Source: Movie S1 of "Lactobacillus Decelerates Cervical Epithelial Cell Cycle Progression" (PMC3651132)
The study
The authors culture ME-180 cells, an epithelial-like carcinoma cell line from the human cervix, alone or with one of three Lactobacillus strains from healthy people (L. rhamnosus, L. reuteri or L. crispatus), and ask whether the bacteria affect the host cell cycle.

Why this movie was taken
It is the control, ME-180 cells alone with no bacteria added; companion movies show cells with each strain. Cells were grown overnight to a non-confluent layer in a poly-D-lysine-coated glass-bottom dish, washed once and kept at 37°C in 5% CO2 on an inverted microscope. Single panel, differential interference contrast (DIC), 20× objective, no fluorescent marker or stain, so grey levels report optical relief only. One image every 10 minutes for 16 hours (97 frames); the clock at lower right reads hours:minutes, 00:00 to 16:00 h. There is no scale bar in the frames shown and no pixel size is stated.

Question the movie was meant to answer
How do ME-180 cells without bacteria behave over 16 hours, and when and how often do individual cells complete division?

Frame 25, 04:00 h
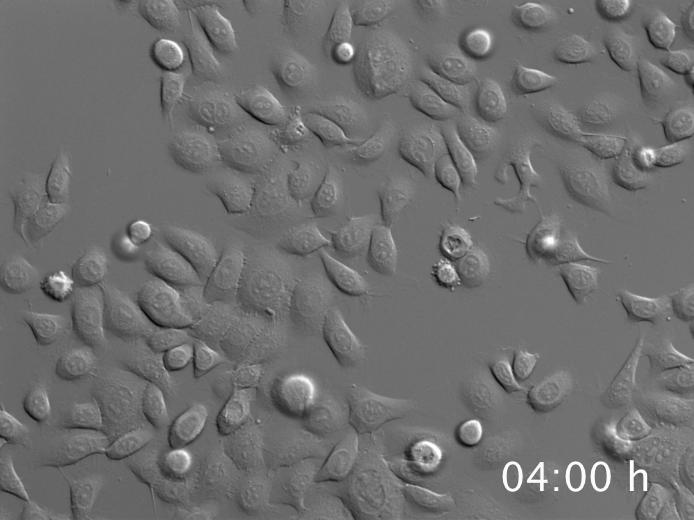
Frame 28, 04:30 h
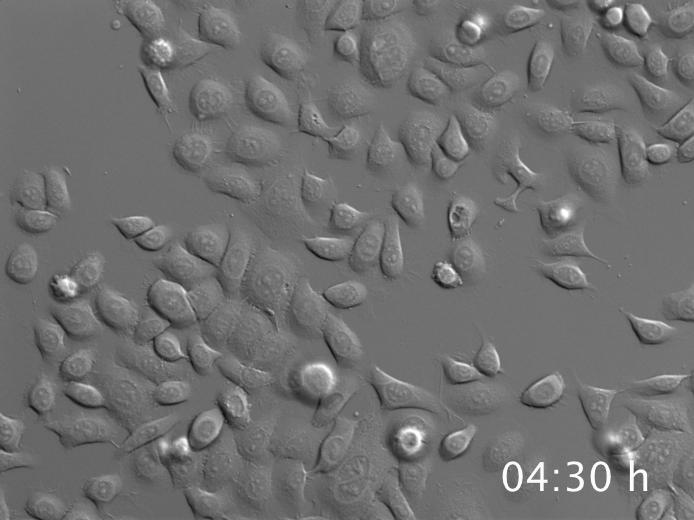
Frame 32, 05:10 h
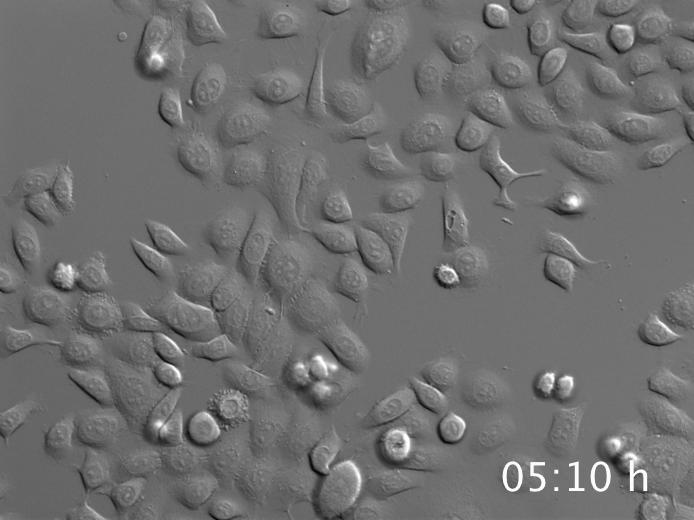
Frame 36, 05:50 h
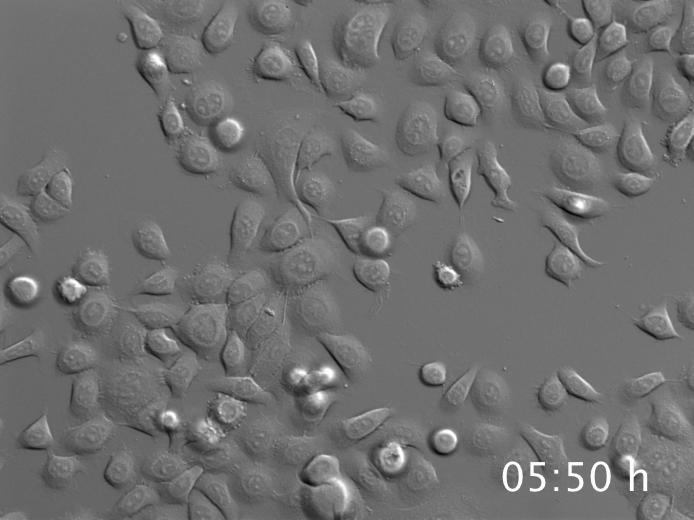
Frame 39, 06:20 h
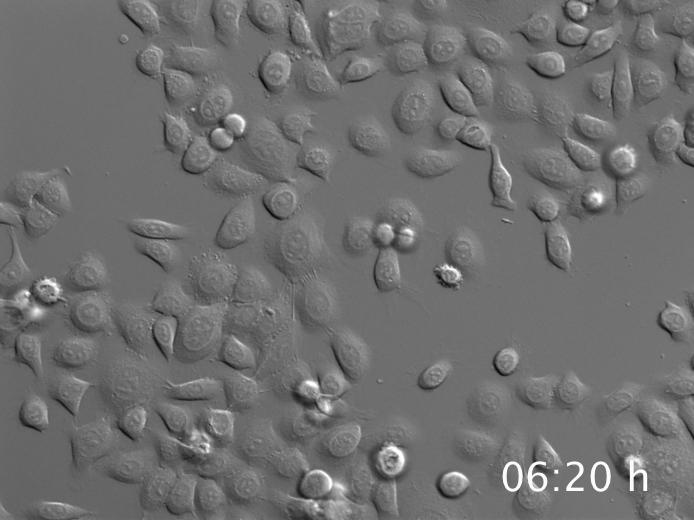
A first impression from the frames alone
An outsized cell rounds for about 110 minutes and abruptly becomes three or four lobes, most of which respread. It is a single smooth sphere to 05:00 and a cluster of at least three lobes at 05:10. The lobes stay tall for about 40 minutes, show thin connecting strands near 06:20 and mostly flatten by 07:10. Delayed and then near-simultaneous splitting fits a polyploid, multipolar mitosis in which furrows are released together. A small flat cell with a visible nucleus lies against or under the sphere before it splits, so one apparent product could be that neighbour.

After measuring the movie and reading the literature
A giant cervical cancer cell divides into several
In a culture with no bacteria, one oversized cervical cancer cell stayed round for nearly two hours and then split within ten minutes into at least three cells that lived on for about eight hours, plus a possible fourth, small cell that broke up after six hours.

What cannot be tested comes first: this is unlabelled DIC, so spindle poles, centrosomes, ploidy and chromosome loss are inferred. The claim concerns one cell.

The event is real. A flat ME-180 cell with one outsized nucleus (frames 14-17) retracts and becomes a smooth sphere at frame 21. It stays round through frame 31, 100-120 minutes; six ordinary mitoses stayed round about 20-40 minutes. Its diameter, 33.6 against 25.5 px, implies about 2.3 times ordinary mitotic volume. Between frames 31 and 32 it becomes three or four lobes, with no drift, jump or splice.

The first reader worried about the small flat cell beside it. That cell has its own nucleus before the split, slips under the lower lobe at 35-37 and emerges by 38-41. Three mononucleate products remain, followed as separate cells to frame 79, about 7.8 hours. The stated refutation is not met up to then. A fourth, small product is probable only. About three lobes show at 34-37 but four at 38, and its path at 39-44 is hidden. It fragments at frame 70, 6.3 hours after the split.

I read this as spontaneous multipolar mitosis in an enlarged, probably polyploid cell. Several measurements limit the first reader's explanation. Of five outsized cells with readable outcomes, two divided more than two ways and three divided in two. One of the latter was also slow, and the second three-way cell was not. The control DNA profile shows almost nothing above G2. 'Furrows released together' needs no special mechanism at 10-minute sampling.

In the companion movies there is one probable three-way division with L. crispatus; two large cells with L. rhamnosus blebbed; L. reuteri was not testable. No rates or strain effects are claimed.

The paper's text, Figs 1, 2, 4 and S1, and its supplement do not mention or plot multipolar division. The nearest opened work is PMC2289843: prolonged multipolar mitoses giving three or four daughters in other transformed lines. PMC6721694 and PMC13325660 show the same kind of event, including viable products. What remains is a new example of a known kind. One practical point (inference): scoring one 'fulfilled cytokinesis' per mother hides such divisions.

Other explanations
1. Bipolar division plus a neighbour miscounted (0.04). For: overlap at 35-39. Against: neighbour traced out separately, leaving T, B and R.
2. Three-way division, with S a hidden pre-existing cell (0.35; a variant of the best explanation). For: only about three lobes at 34-37; S hidden at 39-44. Against: four lobes countable at 38 and S emerges from the lower-lobe region.
3. Apoptotic blebbing of the mother (below 0.02). Against: nucleated products live for about 8 h.
4. Re-fusion into one multinucleate cell (0.03). Against: separate outlines and nuclei at 47-79. Not followed after 79.
5. Two superimposed mitotic cells (0.03). Against: one cell with one nucleus becomes the one sphere.
6. Focus, drift or splice artefact (below 0.01).

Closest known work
Nearest opened: PMC2289843 (passages). H2B-GFP time-lapse of multipolar mitoses in transformed lines. Same: mostly tri- or tetrapolar, prolonged metaphase, three or four daughter nuclei. It also finds frequent nullisomy, which would fit, but is not tested by, the death of S. Differs: chromosomes labelled, other lines, daughter survival largely open.

PMC6721694 (passages): untreated polyploid MGC-803 and MCF-7 cells divide multipolarly in 27% and 20%; cites 97% of binucleate HeLa giving 3-4 daughters. Differs: other lines, focus on heat stress.

PMC13325660 (passages): spontaneous tripolar mitosis in MCF10A at about 1-2%, 99.4% survival beyond 24 h. Same: viable unperturbed products. Differs: cell line; one putative product dies here.

Abstracts only, not opened: PMC3208627, PMC13267767, PMC5748979.

Left as new: an unlabelled ME-180 example with daughters followed about 8 h. One targeted ME-180 search found none; that is a thin search.

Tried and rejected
High-threshold Hough detection missed most focal frames and a refined run returned nothing; neither is used for counts. Template matching recovered the focal sphere, but its templates came from the control movie and it found none in L. reuteri, so absence elsewhere is not evidence. Rejected: 'outsized cells always divide multipolarly' (3 of 5 divided in two); 'long rounding predicts multipolarity'; the neighbour as one of T, B or R; the binucleate giant as a repeat, since it is clipped and a neighbour divides beside it.

